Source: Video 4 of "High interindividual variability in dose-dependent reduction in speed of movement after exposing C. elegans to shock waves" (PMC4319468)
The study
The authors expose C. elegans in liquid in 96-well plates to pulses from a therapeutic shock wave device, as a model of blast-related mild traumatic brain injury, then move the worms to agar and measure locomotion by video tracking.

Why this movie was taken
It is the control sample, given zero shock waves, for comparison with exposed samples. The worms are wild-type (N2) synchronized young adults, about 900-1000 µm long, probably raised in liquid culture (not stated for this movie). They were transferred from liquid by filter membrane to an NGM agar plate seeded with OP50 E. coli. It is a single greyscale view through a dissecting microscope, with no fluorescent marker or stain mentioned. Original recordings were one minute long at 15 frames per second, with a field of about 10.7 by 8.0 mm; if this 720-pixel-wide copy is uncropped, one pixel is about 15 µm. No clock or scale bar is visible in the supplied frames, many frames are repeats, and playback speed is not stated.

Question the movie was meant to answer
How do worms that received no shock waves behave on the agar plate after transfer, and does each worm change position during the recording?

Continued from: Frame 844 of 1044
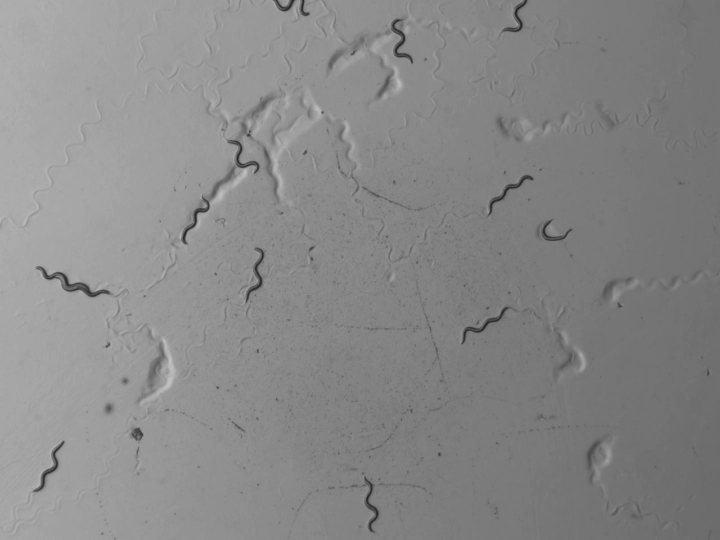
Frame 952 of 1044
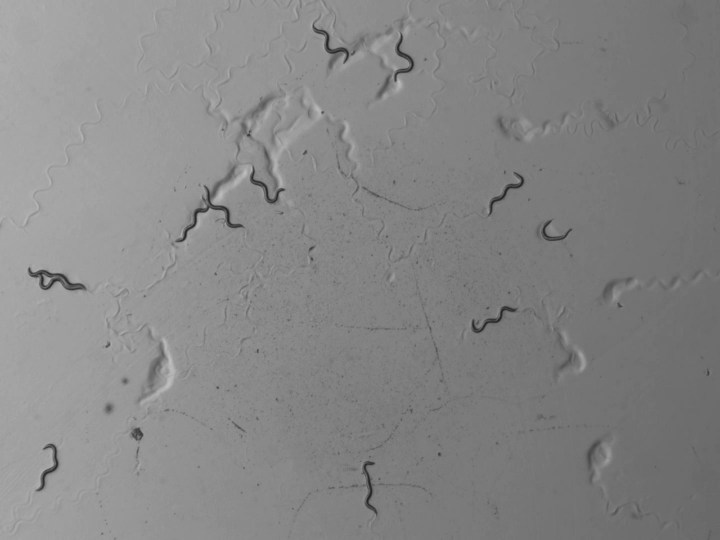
Forward drive still carries most worms, while body contact tests whether it can be overridden. The post-pirouette worm swings its front end over and runs about a body length into the former track partner. It arrives nose first against that worm's side, then pushes its front past that worm's end. Neither visibly reverses. The partner edges away from its visitor and bends its far end, but that slow shift seems to begin before contact, so a touch response is unproven.

The nested pair advances outward as its two leading ends splay; one then curls back to close a small loop against its neighbour. Both worms are therefore steering actively, which makes passive carriage of one by the other less likely. Their front bends have lost their match, although their rears still lie together.

Two worms switch to backward drive. The worm below the C-shaped animal inches forward, then backs about a fifth of a body length toward its patch with its outer end hooked. The lower-left worm likewise runs on, slides back by about a fifth of a body length and swings its head, probably choosing a new course. A newcomer crawls from the top edge to a wet patch. The C-shaped worm stays still.

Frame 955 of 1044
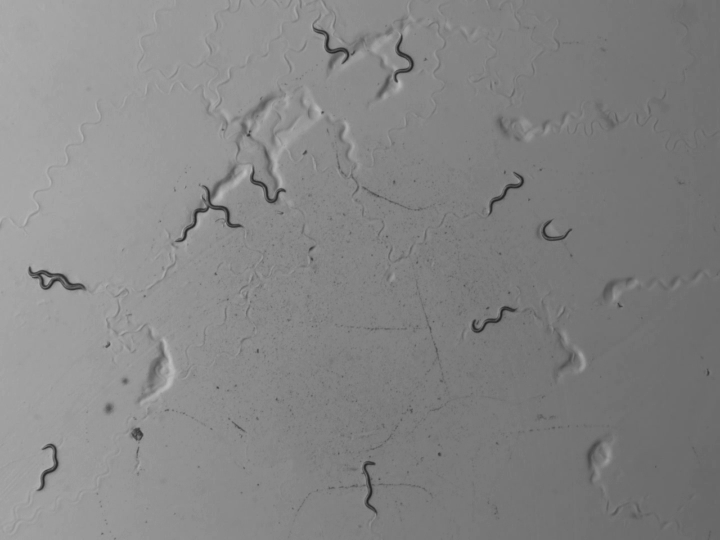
The worms' locomotor state has not visibly switched in this very brief interval: no animal completes a turn, starts a clear reversal or breaks contact. The clearest change is in the worm below the C-shaped animal, whose hooked outer end curls in slightly more while the rest of its body stays almost in place. This is probably a small local contraction of head and neck muscle, though which end is the head remains uncertain. The shift is too small to show whether its earlier backing continues or a deeper turn is beginning.

The nested pair keeps its small loop and aligned bends, with only a slight adjustment near the splayed ends. The post-pirouette worm and the former track partner remain in contact without visible retreat, which adds little to the touch question over so short a time. The other worms' near-stillness, including the C-shaped one's, cannot separate slow crawling from a pause or lasting inactivity here.

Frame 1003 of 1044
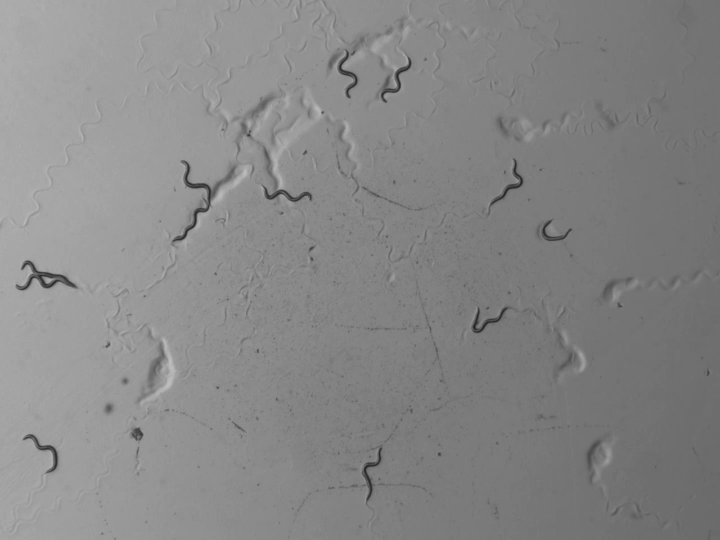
Forward drive now dominates, and the post-pirouette worm resolves its contact by crawling straight past. Its front swings over and extends onto open agar while its rear is drawn through the crossing point, until only its tail end lies by the former track partner. The partner hardly moves, so side contact again forces no visible reversal. The worm leaving the wet furrow head threads its tail through its old bend and gains about a third of a body length.

Below the C-shaped worm, the hooked end lengthens into a sharp V as the opposite end is drawn in. That marks the hooked end as the head and shows the earlier backing was brief; forward drive is carrying the body into a new heading.

The top pair, the lower-left worm and the bottom-edge worm also advance. The nested pair slides outward as the head that had closed the loop swings off its neighbour and the two fronts splay, so each probably steers independently while the bodies still touch farther back. The worm beside the C-shaped one mainly swings its head, and the C-shaped worm stays still.

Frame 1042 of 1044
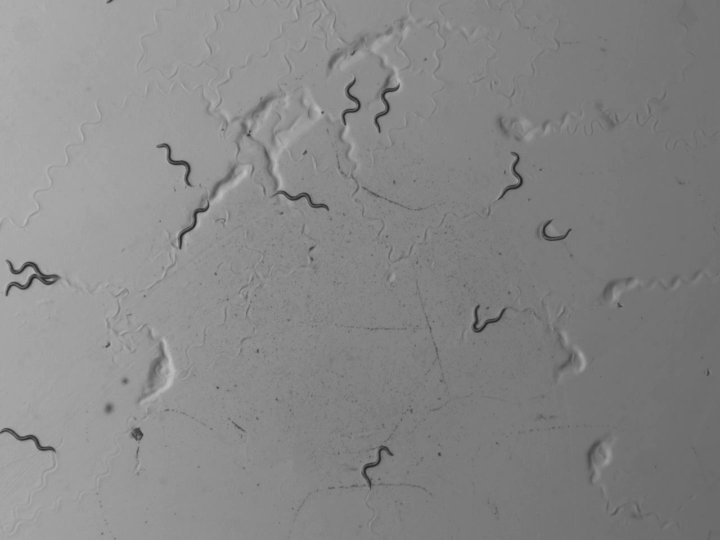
Forward drive keeps most worms travelling to the end of the recording, and body contact ends without a visible retreat. The post-pirouette worm draws its tail clear of the former track partner and crawls on, opening a gap. The partner mainly swings its outer end along the furrow, probably a head sweep.

Both worms at the top leave their wet patch, running nearly in parallel for about two-fifths of a body length. The lower-left worm straightens as its tail passes the old corner, and its head reaches the field edge. The worm beside the C-shaped one turns its head-swinging into a short advance. The nested pair slides outward with its fronts held apart on separate headings and only the rear parts still touching, so close nesting has largely ended. The bottom-edge worm advances and hooks its front end.

The worm below the C-shaped one barely leaves its V, so the forward drive I inferred there has at least paused. The C-shaped worm never visibly moved: without shock waves, crawling is the rule, with one unexplained exception.

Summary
Untreated worms crawl by passing alternating dorsal and ventral bends backward along the body and pushing against the groove they press into the agar. In other work, excitatory and inhibitory motor neurons, stretch feedback and command interneurons generate and direct this wave. By frame 103 many worms were running forward, while others reversed or turned. One worm coiled deeply (frames 103-154) and had resumed crawling by frame 250. By frame 397 several had travelled far or left view. Forward runs dominated by frame 544, with turns mixed in. One worm reversed, curled (frame 643) and ran off on a new heading (frame 742), a clear pirouette; another, in the lower-left corner, slipped back, coiled across its own body and left nearly the opposite way (about frames 655-790). Short reversals recur to the end, including two in frames 844-952. Two worms lay closely nested from about frame 790 to 863, then their fronts splayed and only their rears still touched by frame 1042. Body contacts, including a nose-first one at frames 923-1042, mostly ended without visible reversal. One worm on the long furrow stayed near its place after about frame 476, and one C-shaped worm never visibly moved. Playback speed is unstated, so frame numbers are the only reliable times.

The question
The movie answers this largely. Worms given no shock waves crawl actively after transfer, reversing, turning and steering; frames 1, 298, 547, 811 and 1042 show new positions and accumulating wavy tracks. Of about sixteen worms present at the start, all but one visibly move at some point. The exception is the C-shaped worm, which keeps its place and posture in every frame examined, to within about a pixel. The furrow worm moves its ends but makes almost no net progress between frames 547 and 1042. Worms entering, leaving and overlapping make later identities uncertain, so this is not a strict tracked count. This movie alone is a baseline and shows nothing about shock-wave effects.

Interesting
First, the nested pair keeps its bends nearly in register while closely packed (about frames 790-863), then the fronts lose that match as the heads steer apart. Contact or a shared water film may have aligned their waves, as in crowded swimmers, or one body may simply have fitted the other's groove. The alignment is clear; the cause is not. Compare bend phase before and after contact, on wetter and drier agar, and in touch-defective *mec-4* mutants.

Second, the C-shaped worm stays still while its neighbours roam. It could be quiescent, injured by handling or dead. The immobility is certain; the reason is unknown. Prod it, watch pharyngeal pumping, and count such worms in untransferred controls.

Third, the worm below the C-shaped one backs toward its wet patch at about frames 97-169 and 313-385, and after the second retreat curls its head in and out without changing heading. It leaves after about frame 433 but still backs briefly at about frames 625-673 and 865-937. This may be local search, retention by the wet film, or slow recovery from liquid. The pattern is measured, but it is one animal. Track many worms after transfer, varying surface wetness and food.

